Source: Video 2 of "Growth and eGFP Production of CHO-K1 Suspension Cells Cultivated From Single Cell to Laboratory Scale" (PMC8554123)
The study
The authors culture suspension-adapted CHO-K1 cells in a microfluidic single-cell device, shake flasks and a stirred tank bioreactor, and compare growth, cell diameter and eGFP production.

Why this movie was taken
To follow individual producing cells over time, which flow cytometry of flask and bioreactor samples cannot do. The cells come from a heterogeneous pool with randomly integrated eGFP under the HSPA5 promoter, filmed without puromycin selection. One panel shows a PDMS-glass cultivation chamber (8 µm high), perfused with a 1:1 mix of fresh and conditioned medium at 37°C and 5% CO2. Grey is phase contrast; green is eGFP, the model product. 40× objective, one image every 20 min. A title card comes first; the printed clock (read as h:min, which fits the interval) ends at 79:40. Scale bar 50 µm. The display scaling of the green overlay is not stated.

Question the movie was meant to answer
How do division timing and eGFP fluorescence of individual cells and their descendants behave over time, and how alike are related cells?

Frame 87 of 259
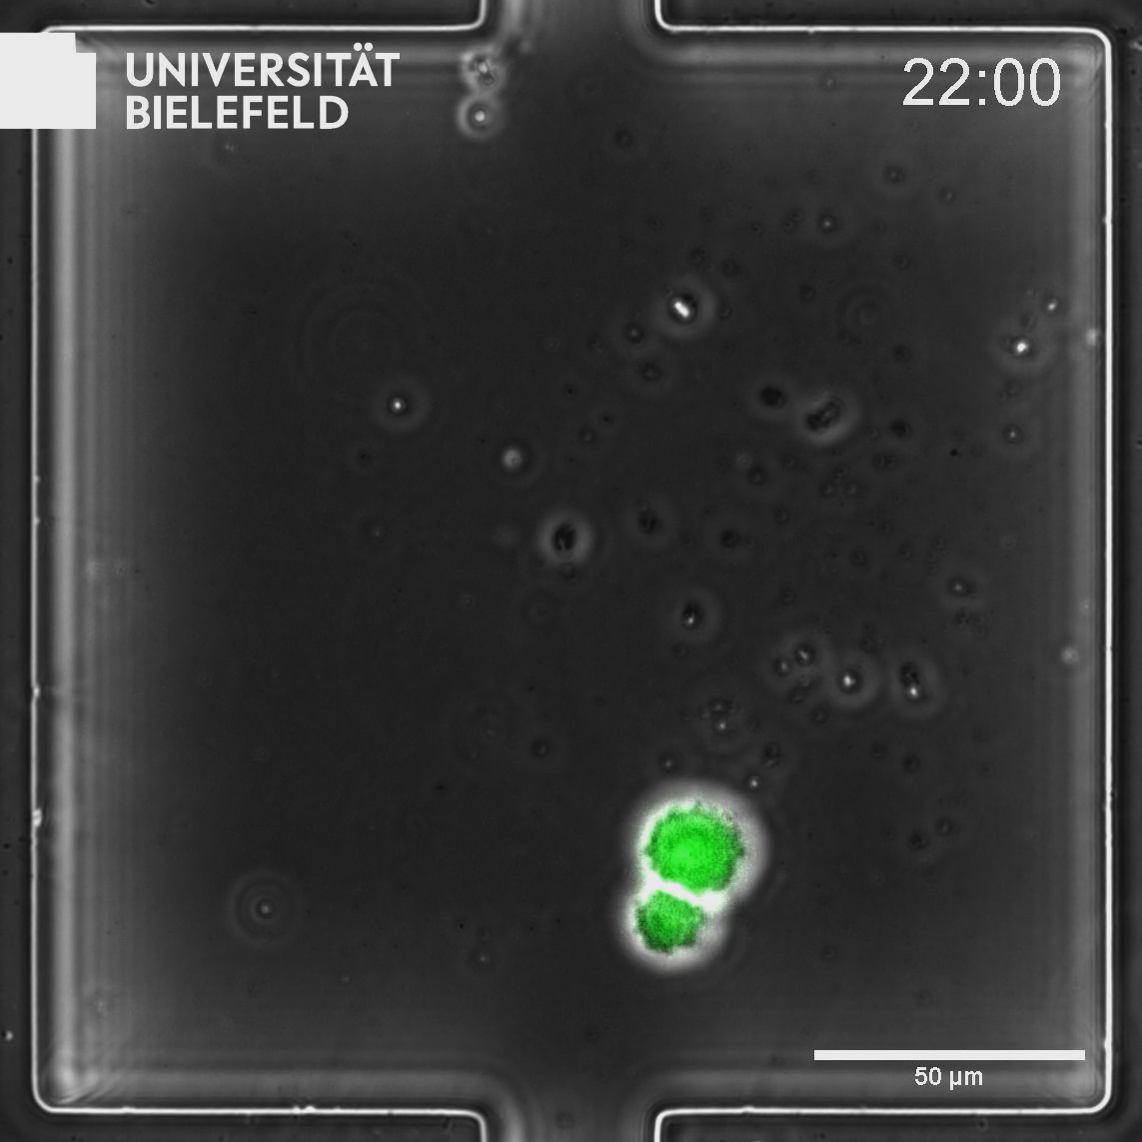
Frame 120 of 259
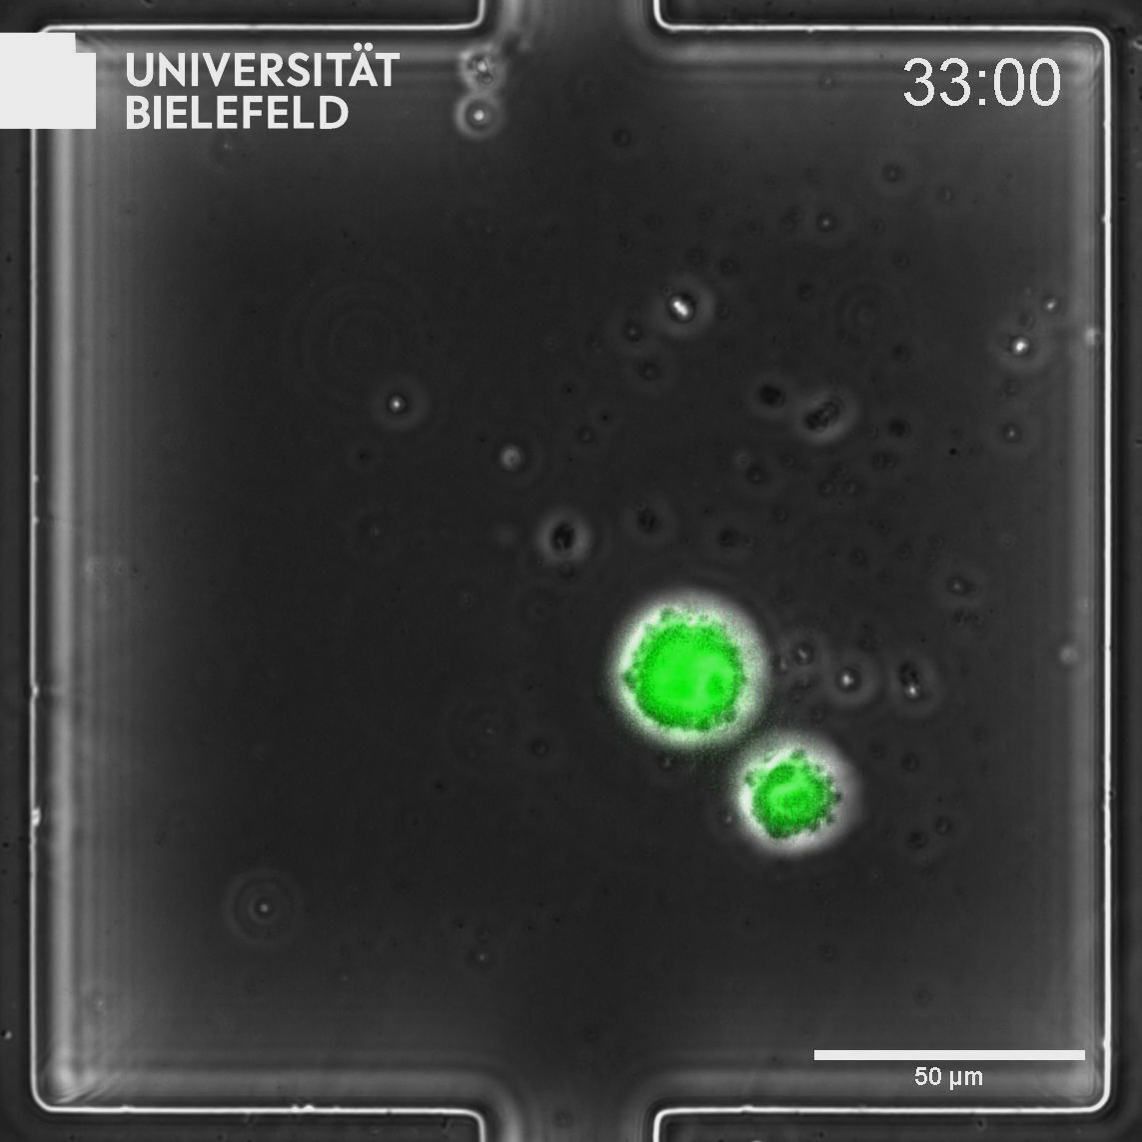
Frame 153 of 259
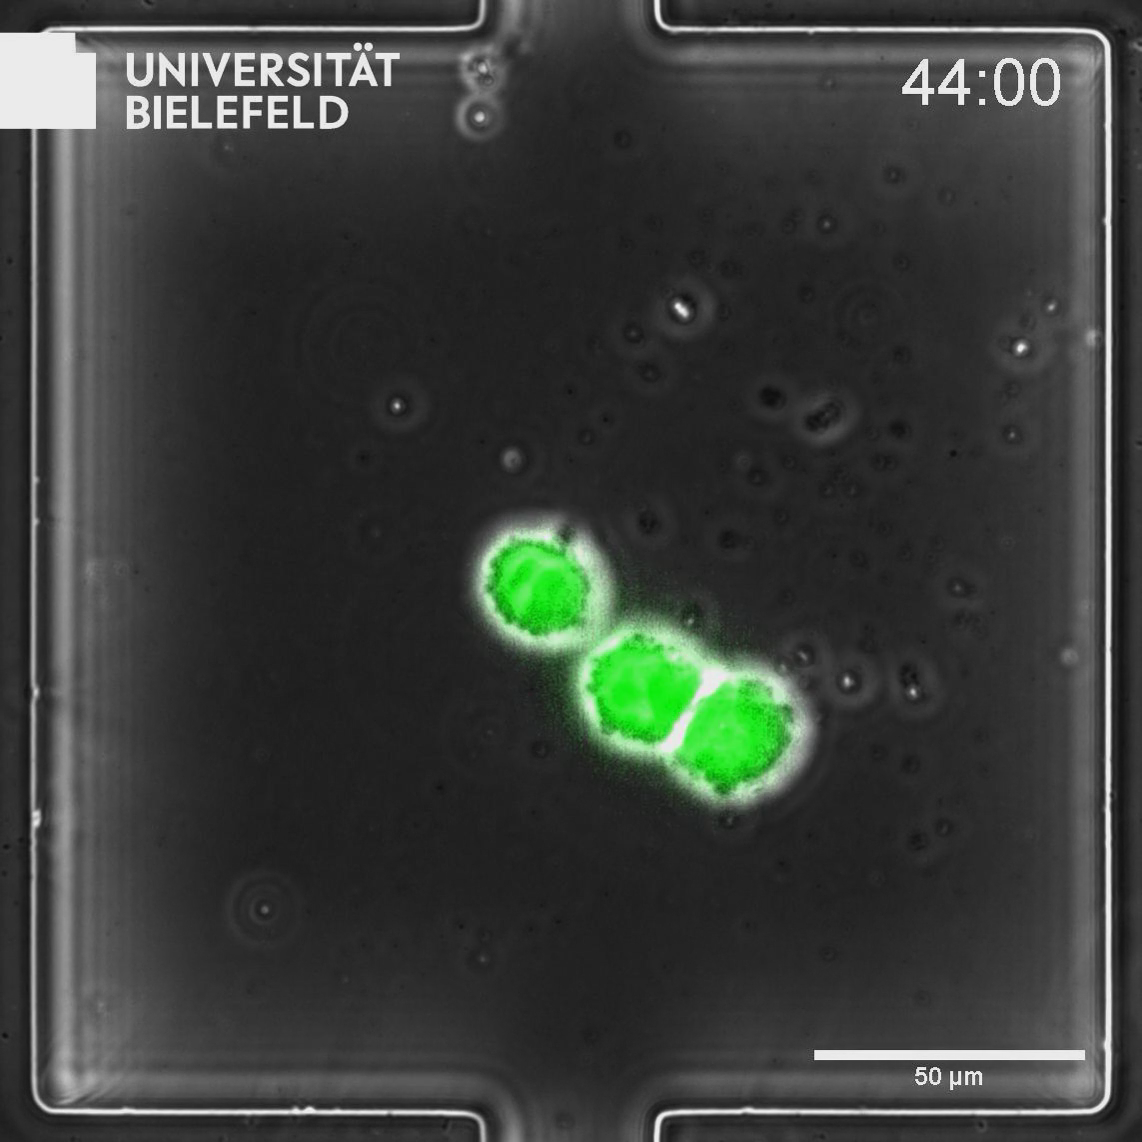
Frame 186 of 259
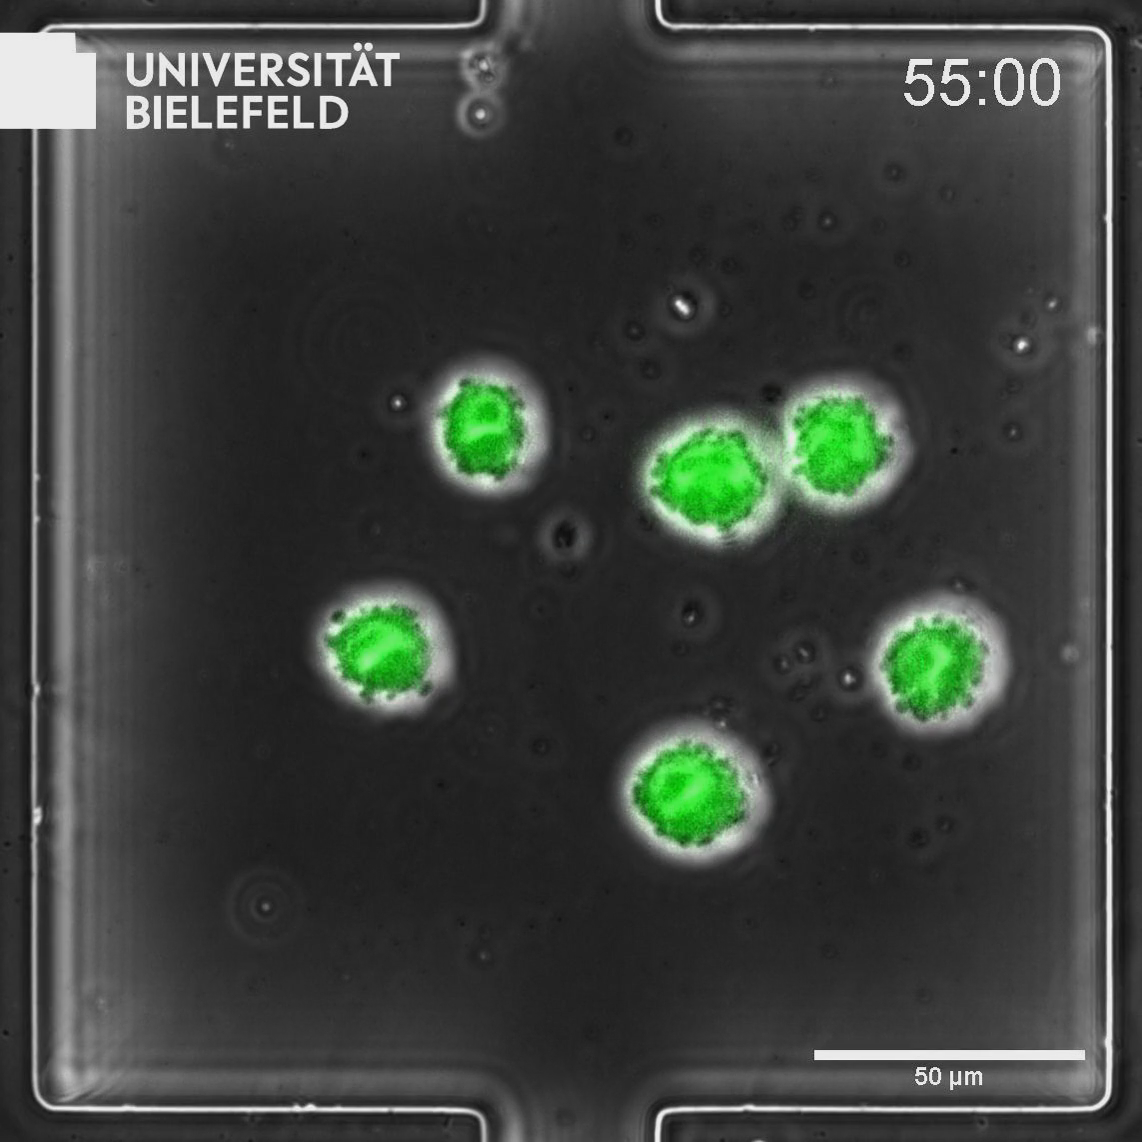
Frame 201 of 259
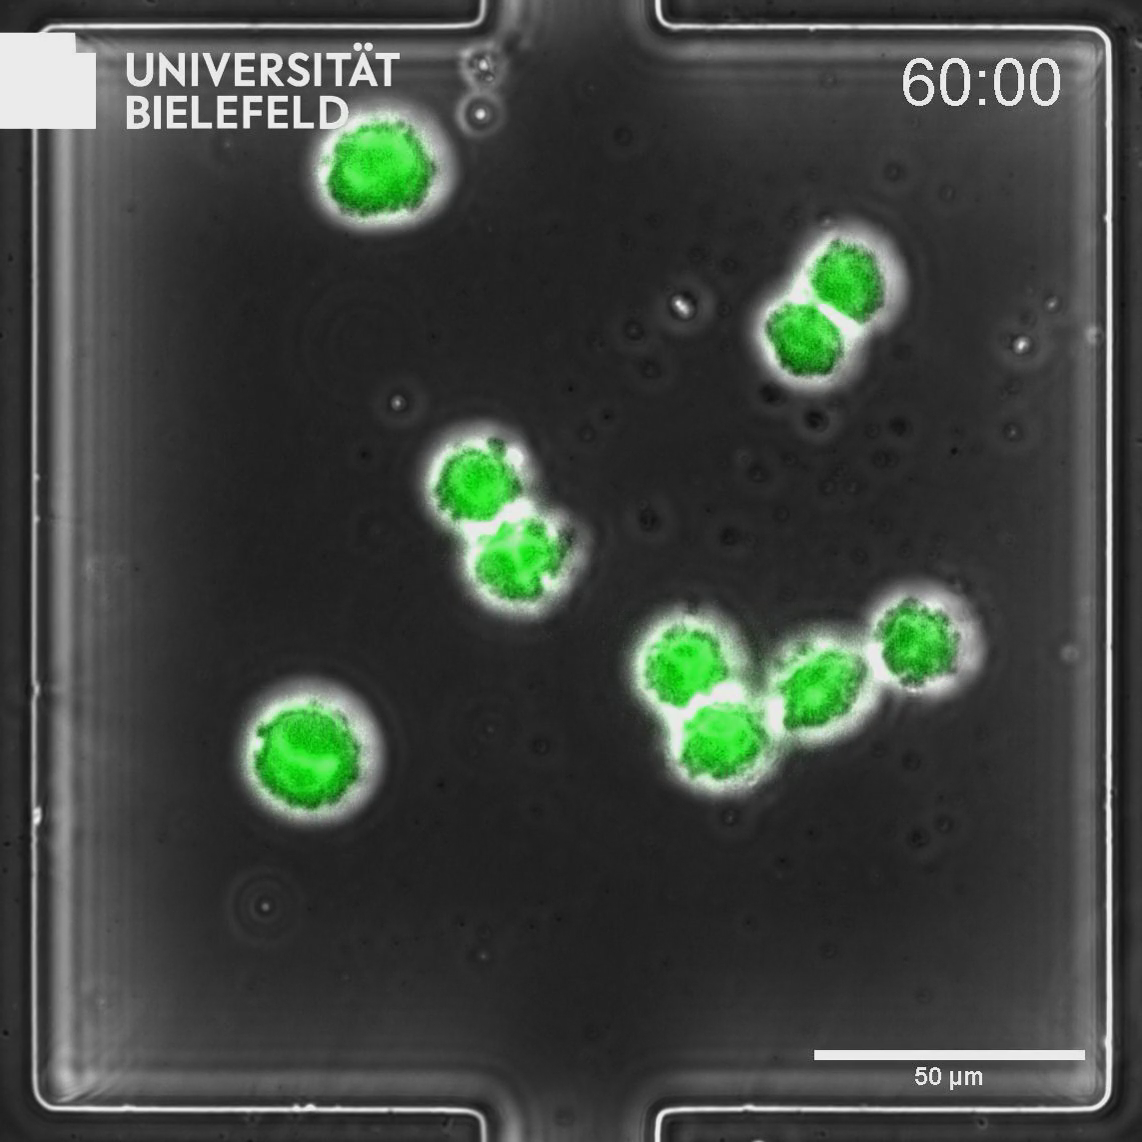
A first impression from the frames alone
The smaller sister of an unequal division takes 10 h longer, divides at near-family size, and her daughters return to ordinary, matched cycles. Seen in frames: the founder splits into daughters about 16-17 and 11-12 µm wide. The larger divides after 12 h 40 min, the smaller after 22 h 40 min at about 20 µm, and the smaller one's daughters divide after 14 h 20 min and 14 h 40 min. Established: many mammalian cells correct unequal birth size only partly (adder-like). Inference: this near-complete return to family size by a lengthened interphase looks more like a size threshold. The delay is not passed on, so it is probably a consequence of birth size rather than of genotype. It is one pair only, and temporary stress is an alternative.

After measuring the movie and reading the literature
Small CHO sister divides late, as authors noted
In one hamster ovary cell family, a very unequal division left a small daughter that took ten hours longer to divide while her own two daughters cycled normally; the authors already report this, and the sizes measured here are only partly evened out, so they do not show a strict size threshold.

The tests that would settle the cause (many unequal pairs, volume, a cell-cycle marker, DNA content) cannot be run here. The one threshold test that can be run goes against the reader's size threshold.

The observation is real, for one division of nine examined in the main movie. By frame 86 the founder has split into a large and a small daughter. They divide after 12 h 40 min and 22 h 40 min. The small one's two daughters divide after 14 h 20 min and 14 h 40 min; the large one's after 12 h 20 min and 14 h 20 min.

At birth the sisters cover 198 and 91 µm²; late in interphase, 329 and 252. The small sister reaches the low edge of its family but not its sister's size. In six related cells, late size rises with birth size with slope 0.65 (95% interval 0.34-0.97). That excludes a perfect threshold, and does not cleanly separate constant added size from something in between. The cycle-length trend rests largely on the small sister itself.

The small sister's overall doubling time, 14.3 h, is ordinary. From about 161 µm² upward it needs as long as its relatives: 11.2 h, against 11.0-13.1 h in three others. But from 122-145 µm² it takes 4-5 h longer than its daughter S1, crossing a growth plateau at 7-11 h. Its mean fluorescence also falls early and recovers. So size probably matters most, with slowed early growth likely contributing. S1's first outlines are squeezed by neighbours, which may inflate that gap. Cause and cell-cycle phase are inferred.

At frame 86 the large daughter also carries a second notch, gone one frame later and absent in the other eight divisions. It might be an abortive three-way division or only a bleb.

Video 1 offers no comparable division among those inspected; one mild case agrees in direction with uncertain identities.

The paper already makes the main point: a twofold difference in time to division, attributed to the asymmetric division in this video, with little variation later (Figure 5B). Figures 2, 3 and 4 do not trace these cells. The nearest size result is PMC6095894, where asymmetric HeLa and MDCK sisters also only partly equalise. What is left is area traces for one CHO family, so interest is low.

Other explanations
1. Temporary impairment of S, alone or added to size. For: plateau at 7-11 h; 4-5 h excess at matched area 122-145 µm²; lowest absolute growth of the 6; mean green falls from roughly 110-120 to about 85 display units in 5-6 h, then recovers. Against: growth never stops and overall doubling time is ordinary. About 45% as a contributor, 20% as the main cause.

2. Unequal chromosomes or a tripolar-like cytokinesis. For: at frame 86 the large daughter has a second deep notch, gone at 87; none in the other 8 main-movie divisions checked. L later shows several dark nucleoli, S mostly one. Against: one 20-min frame, no DNA marker, L appears to have one nucleus, all offspring followed divide. A passing cortical bleb looks the same. About 12%.

3. Segmentation artefact. Newborn touching cells are outlined too small, S1 most. The L/S difference is visible by eye and in green area. Below 5% for the main difference.

4. Clock variation unrelated to size. The other 5 cells span 12.3-14.7 h; S at 22.7 h is far outside. About 5-10%.

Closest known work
Nearest for the event: PMC8554123 (source, opened): same cells, delay and attribution; lacks size traces.

Nearest for the size result: PMC6095894 (opened, passages): mammalian adder or near-adder by volume; asymmetric HeLa and MDCK divisions are significantly reduced in asymmetry at the next mitosis 'but not completely compensated'; G1 longer for small newborns. Differs: other lines, true volume, many cells.

PMC10769027 (opened, passages): small cells may catch up in G1; growth-rate modulation by mass.
PMC3382600 (opened, passages): HeLa confined to 3-7 µm show uneven and multi-daughter divisions with some re-fusion; a possible parallel to frame 86 (CHO here at 8 µm).
PMC6478688 (opened, passages): MDCK cycle-length outliers from asymmetric divisions; size left open.

Left as new: only area traces of one CHO pair and its four daughters. Searches gave no closer Chinese hamster hit; non-PMC literature not covered.

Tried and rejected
A fixed-threshold outline split some cells at nuclear texture, so a local-midpoint outline and green half-maximum area were used. The automatic S1 track switched cells near frame 167 and was redone with way-points. The fixed threshold found no cells in most Video 1 frames and was lowered. An apparent exact-adder match from last frames (L 391, S 287) was rejected: L is mitotic there, S still interphase. My earlier reading that area accounts for the whole delay was withdrawn: remaining time matches S1 only at or above about 161 µm², not at 122-145. Third-generation tracking past frame 200 was not attempted because of crowding.

